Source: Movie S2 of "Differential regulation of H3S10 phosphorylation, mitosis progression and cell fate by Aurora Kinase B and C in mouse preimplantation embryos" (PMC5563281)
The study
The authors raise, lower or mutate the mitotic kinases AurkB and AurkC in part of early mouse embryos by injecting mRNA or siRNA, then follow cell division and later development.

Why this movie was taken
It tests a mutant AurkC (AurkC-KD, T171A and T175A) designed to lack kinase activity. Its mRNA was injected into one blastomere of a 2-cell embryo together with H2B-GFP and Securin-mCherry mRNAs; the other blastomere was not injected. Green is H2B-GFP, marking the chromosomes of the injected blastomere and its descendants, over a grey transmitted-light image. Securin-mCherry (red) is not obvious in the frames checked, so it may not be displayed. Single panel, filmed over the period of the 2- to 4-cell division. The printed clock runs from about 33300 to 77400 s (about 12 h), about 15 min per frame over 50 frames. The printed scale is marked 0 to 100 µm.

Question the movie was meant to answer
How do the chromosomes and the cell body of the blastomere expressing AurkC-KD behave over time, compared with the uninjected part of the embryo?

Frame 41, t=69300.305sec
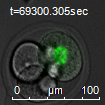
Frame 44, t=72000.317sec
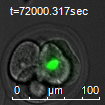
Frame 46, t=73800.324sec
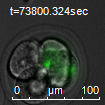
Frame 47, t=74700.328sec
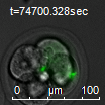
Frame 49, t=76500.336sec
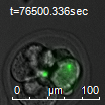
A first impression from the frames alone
Chromatin collapses from a dispersed field to a dense clump in the same 15-minute step as the first cortical contraction. Seen: at frame 43 H2B-GFP is a dim, patchy field about 20 µm across in a smooth round cell. At frame 44 it is a bright clump about 14 by 12 µm and the granular cytoplasm has retracted and lobed. At frame 45 the core is only about 6-7 µm. Inference: one switch seems to act on both chromatin and cortex. Falling Cdk1 activity could collapse the spindle, clump chromatids and release cortical contractility together; caspase-driven death in mitosis could also do both. An anaphase set moving along the line of sight would look compact too, but does not easily explain continued shrinkage without a nucleus forming. The joint abruptness after hours of stability is not explained by simple cytokinesis failure.

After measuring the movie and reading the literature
Loosened chromosomes clump as one arrested cell buckles
In one mouse embryo cell carrying a mutant Aurora C and stuck in division for over ten hours, the loosened chromosomes drew into one clump in the same 15-minute step in which the cell surface first buckled, and two unequal lumps were seen within the next 45 minutes; a late, faulty exit from division is the likeliest but untested cause.

This rests on one cell in the only AurkC-KD movie. The deciding tests (cyclin B, tubulin, caspase, z-stacks) cannot be run on it.

The injected blastomere enters mitosis at the start and is still there about ten and a half hours later, long after its neighbour divided at frame 6. The central observation is real, 1 of 1: between frames 43 and 44 chromatin half-maximum area falls from 246 to 132 um2 and peak rises from 153 to 234, flux conserved, and the round cell becomes lobed. The lobing is judged by eye; the outline area changes only 2%. Uninjected-cell sharpness is stable, zona sharpness falls 14% and the clump shifts about 10 um, so a contribution from depth is possible but unlikely to explain the collapse.

Two parts of the first reading need narrowing. The chromosomes were not stable until then: they loosen over about 3 h. And at frame 45 the bright core does shrink, but holds only a minority of the signal by both measures used; the rest lies in a concentric halo and the diffuse component. Two unequal masses are seen 29 and then 34 um apart at frames 46-47.

The joint timing does not need a special switch. In 3 of the 3 comparison movies that leave metaphase, control (S1A), AurkC overexpression (S1C) and siAurkB (S1D), chromatin and cortex also change within one 15-minute step; two others end too soon. But 0 of 3 makes one dense clump, so that part is unusual. The later masses do not swell as those in S1C eventually do, a comparison with one movie and with possible focus bias.

I favour late, defective mitotic exit after loosening (60%). Death (22%) and a tilted late anaphase (15%) are not excluded. Cohesion fatigue and Cdk1 loss are inference, and so is any role for AurkC-KD in the clumping itself.

The paper reports slowed Securin loss and cytokinesis failure in nearly 90% of 26 AurkC-KD cells, and the movie legend says the same. In the text read, Figures 1 and 2, and the supplement text, the collapse is not described or plotted. The nearest paper opened shows human cells in extended metaphase scattering their chromatids, then exiting with two or three masses or dying with hypercondensed chromatin. What is left as new is a single embryonic example with a transient clump and simultaneous cortical buckling. Imaging every 1-2 minutes in three dimensions, with cyclin B and caspase reporters and more KD embryos, would decide.

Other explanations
1. Death during or just after mitosis, about 22%. For: compact masses that do not swell, lobed cytoplasm, rising diffuse green. Against: the cell is not lysed at the end; two separated masses. No death marker: untested.
2. Late anaphase partly along the optical axis with a misplaced furrow, about 15%. For: two masses by 46-47; 20x 0.7 NA Leica imaging gives no depth here; most signal at 45 is outside the core. Against: volumes about 2:1 and together only about 39% of the frame-44 clump (though focus and the fit bound could lower this), halo concentric with the core, no ordinary furrow seen. The first reader's refuting test, z-stacks, cannot be run.
3. Focus or display artefact alone, about 3%. Uninjected sharpness stable, display jump outside the window; the small zona-sharpness fall and 10.6 um centroid shift are the evidence for it.
Whole-embryo stress is a contributory possibility: uninjected cells change shape from about 46, about 10 h after their division at 6, which also fits their next cleavage (inference).

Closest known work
PMC3149067 (opened, keyword passages) is the nearest: HeLa and RPE1 cells in extended metaphase scatter chromatids, persist 8-25 h, then exit in a non-anaphase-like manner with chromatin in two or three masses, or die with hypercondensed chromatin. Same: long arrest, scattering, sudden end, more than one mass, exit-or-death ambiguity. Left as new: a cleavage-stage mouse blastomere with AurkC-KD, a transient single clump, and the cortex buckling in the same step, all in one cell. PMC3123354 (opened, keyword passages): checkpoint overexpression arrests mouse zygotes at metaphase; exit not followed in passages read. PMC5711930 (opened, keyword search gave no match): Aurora B inhibition and slippage. Not opened, abstracts only: PMC4444126 (blebbing coincides with metaphase exit), PMC8786303 (Ki-67 and chromosome clustering), PMC4496220 (PLK1/Aurora co-inhibition), PMC3937256 (AURKC mutant in oocytes).

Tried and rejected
Simple stage focus jump (uninjected sharpness stable, though zona sharpness falls 14%). Display change (38-39). Cell-outline area as a contraction measure (2% change, unusable). Continued compaction of the whole clump at 45. Weak points of my own measures: the broad fit component hits its lower width bound (32.5 um) in several frames, so its share is approximate; aperture and fit disagree on the core's share at 45 (40% of above-threshold signal against 16% of the frame-44 clump); late totals fall from about 48,000 to 33,000 (frames 46-50), partly because a green lobe leaves the measured window. In S1D the cortex lobes while chromatin becomes diffuse (peak 190 to 65), so cortical change does not always come with a clump.

